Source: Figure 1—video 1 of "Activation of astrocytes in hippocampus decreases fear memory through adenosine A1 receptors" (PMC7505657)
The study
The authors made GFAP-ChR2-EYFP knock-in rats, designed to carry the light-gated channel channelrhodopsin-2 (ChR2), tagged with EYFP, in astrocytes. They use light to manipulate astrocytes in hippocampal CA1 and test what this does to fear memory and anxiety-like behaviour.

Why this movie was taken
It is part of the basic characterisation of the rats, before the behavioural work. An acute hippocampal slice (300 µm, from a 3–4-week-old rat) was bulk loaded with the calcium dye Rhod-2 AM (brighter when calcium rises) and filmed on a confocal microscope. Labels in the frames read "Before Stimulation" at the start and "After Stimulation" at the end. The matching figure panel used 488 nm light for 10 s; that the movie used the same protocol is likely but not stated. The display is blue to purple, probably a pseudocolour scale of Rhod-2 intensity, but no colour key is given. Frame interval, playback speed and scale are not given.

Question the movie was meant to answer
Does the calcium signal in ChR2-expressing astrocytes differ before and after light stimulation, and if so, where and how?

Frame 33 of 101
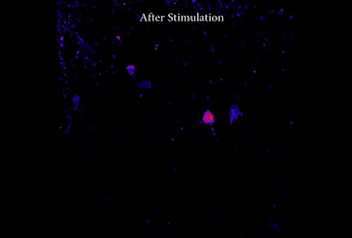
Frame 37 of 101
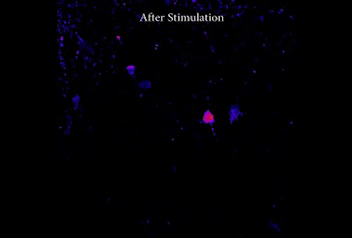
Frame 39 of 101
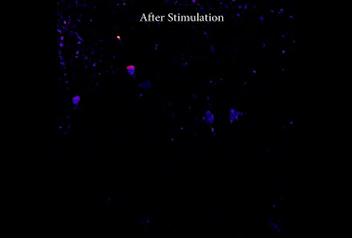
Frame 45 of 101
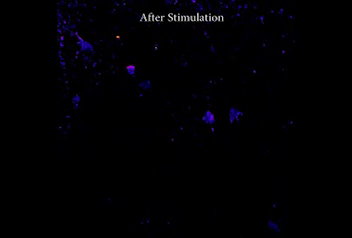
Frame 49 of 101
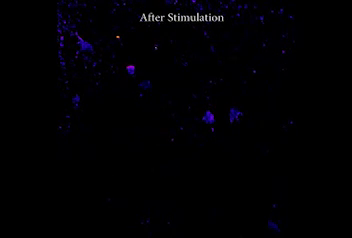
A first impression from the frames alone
Baseline structures vanish together after the light and partly return near the end, as the structures that lit up fade: a possible reversible tissue movement. Seen: by frame 33 the small round body near the right edge and the lower lobe of the second responder are almost gone, the fine specks take a new pattern, and the one-ended soma and the spot beyond it start to brighten. Around frames 87-93 the trend partly reverses: the right-edge body is visible again, small spots reappear below the second responder, the edge soma returns, and the spots and cap fade. Inference: these opposite changes fit a slow axial shift that partly reverses, as transient swelling of astrocytes or tissue after depolarisation and potassium or water uptake would give. If so, some late 'calcium' events, including the edge cell's late return and the cap, are partly changes of optical section. Stage drift is the plain alternative, and the cap's recovery at frame 99 does not fit a simple return.

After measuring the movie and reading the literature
Brain slice picture shifted; swelling not shown
In one brain-slice movie, about half of the faint specks and some cell bodies drop out within about 40 seconds of the light and most do not return, which fits a small lasting loss of focus plus fading dye better than astrocytes swelling and recovering, although nothing in the movie measures focus or cell volume.

This is one movie of one slice, with no depth reference, no raw fluorescence and no unstimulated control. The cause of what is seen therefore cannot be tested here.

What is seen. Each image is held about six frames and is about 21 s from the next. Colours are dF/F0 clipped at -0.2, so a body that 'vanishes' may have lost only a fifth of its fluorescence. Between 21 and 42 s after light, 7 of 32 specks are lost and 1 gained, against 1 lost per step before light and 2 across it. The pattern of specks changes in 4 of 4 field regions. The right-edge body and second responder's lower lobe go then, but the bottom-right body fell one image earlier and the right-hand soma fades over minutes. 'Together' is thus only partly right.

The return is weak. Of 16 vanished specks, 3 regain half their level in some late image and 1 on average. Likeness to the last pre-light image rises from 0.26 to 0.40, then falls to 0.30, with an interval touching zero. A half return would have given about 0.6. The right-edge body does partly return; the cap recovers at the last image and the edge soma had already brightened at frame 50.

What may explain it. I favour a small, mostly lasting change of optical section plus dye loss (about 60%). Uniform dimming alone cannot give the new pattern, and a sideways creep accompanies it. Cap and spot A were dimming before light, and later images resemble two of three earlier pre-light images more than the last one.

What speaks against that. Far more specks are lost than gained, which a pure focus change would not predict. Before light there was little speck turnover and at most 0.1 px of shift, so the main movement starts after light; a lasting light-evoked deformation is a real rival (15%). One shift component partly falls back late, which gives reversible swelling some support (8%). By correlation, the step's difference from pre-light steps has an interval touching zero.

Astrocytes here do swell in high potassium, and those authors had to guard against tissue volume change and drift. False signals from axial movement are well known. The paper shows the lobe loss and cap in Figure 1E, cropped and unremarked.

The two large early responses precede the break and are not put in doubt. The late cap and bright spots should not be called calcium events without a reference channel.

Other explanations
1. Light-evoked, lasting deformation, heating or movement of the slice, about 15%. For: the break comes 21-42 s after light, creep starts after light, speck turnover was low before. Against: one movie, no unstimulated slice, some pre-light change.

2. Bleaching or dye loss without movement, about 10%, and a likely contributor. For: 7 lost to 1 gained, slow fading of the right-hand soma, field mean 3.4 to 1.4. Against: uniform dimming does not reproduce the step; cap and spot A brighten.

3. Light-evoked reversible swelling (first reader), about 8%. For: timing; right-edge body partly returns; one shift component against image 26 falls from 0.45 to 0.2 px; CA1 astrocytes swell within minutes in raised potassium. Against: 3 of 16 or fewer specks return, rebound interval touches zero, cap and edge soma do not follow one reversal. Volume and potassium untested.

4. Real calcium changes alone, about 5%. For: two large responders (median displayed dF/F0 1.54 and 1.04), and the edge soma's pre-light rise fills its shape and may be calcium. Against: field-wide loss in one step.

5. Display or compression alone, about 2%. Against: Figure 1E shows the lobe loss and cap outside the movie codec.

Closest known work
Nearest: PMC7318612 (opened, passages): axial shifts of a few microns make small structures change intensity falsely, somata less so. Same: artefact class. Differs: two-photon in behaving mice, with a depth marker.
PMC9352931 (opened, passages): CA1 astrocytes swell in raised potassium in slices; z-stacks guarded against tissue volume change and x-y-z drift was corrected by hand. Same: region, slice, both rivals. Differs: bath potassium for minutes, no ChR2.
PMC5595839 (opened, passages): ChR2 astrocytes with Rhod-2 AM in CA1; calcium peaks about 5.9 s after light onset; osmotic change offered only as a possible route to ATP release. Same: preparation. Differs: no section shift in the passages read.
PMC5290168 (opened, passages): more calcium waves in ChR2 than EGFP slices after light. Same: stimulus. Differs: has the control missing here; no movement in the passages read.
PMC12440239, PMC4182039, PMC8431749, PMC8395460: listings only, not opened.
Left as new: nothing of principle; only that this particular movie and Figure 1E carry such a change unremarked.

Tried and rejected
Corrected from my first draft: I had quoted lateral shifts against the first image as if against frame 26, and said the creep never reverses. Remeasured against six references: nearly steady against image 8, but one component partly falls back against image 26.
Lateral shift as whole cause: up to 1 px allowed, old pattern not restored.
Uniform dimming plus clipping as whole cause: correlation stays 0.47.
Pre-light change 'of the same kind' as the step: weakened, because speck turnover before light was only 1 lost per step.
Projection on a pre-light 'depth axis': ambiguous, not used.
First reading of 20 separate images: wrong, redone with one frame per held image.
Sub-region registration failed in three images; speck sharpness is no focus measure in this sparse signal.
Not run: z-reference, raw-intensity and unstimulated controls, which do not exist in the material.

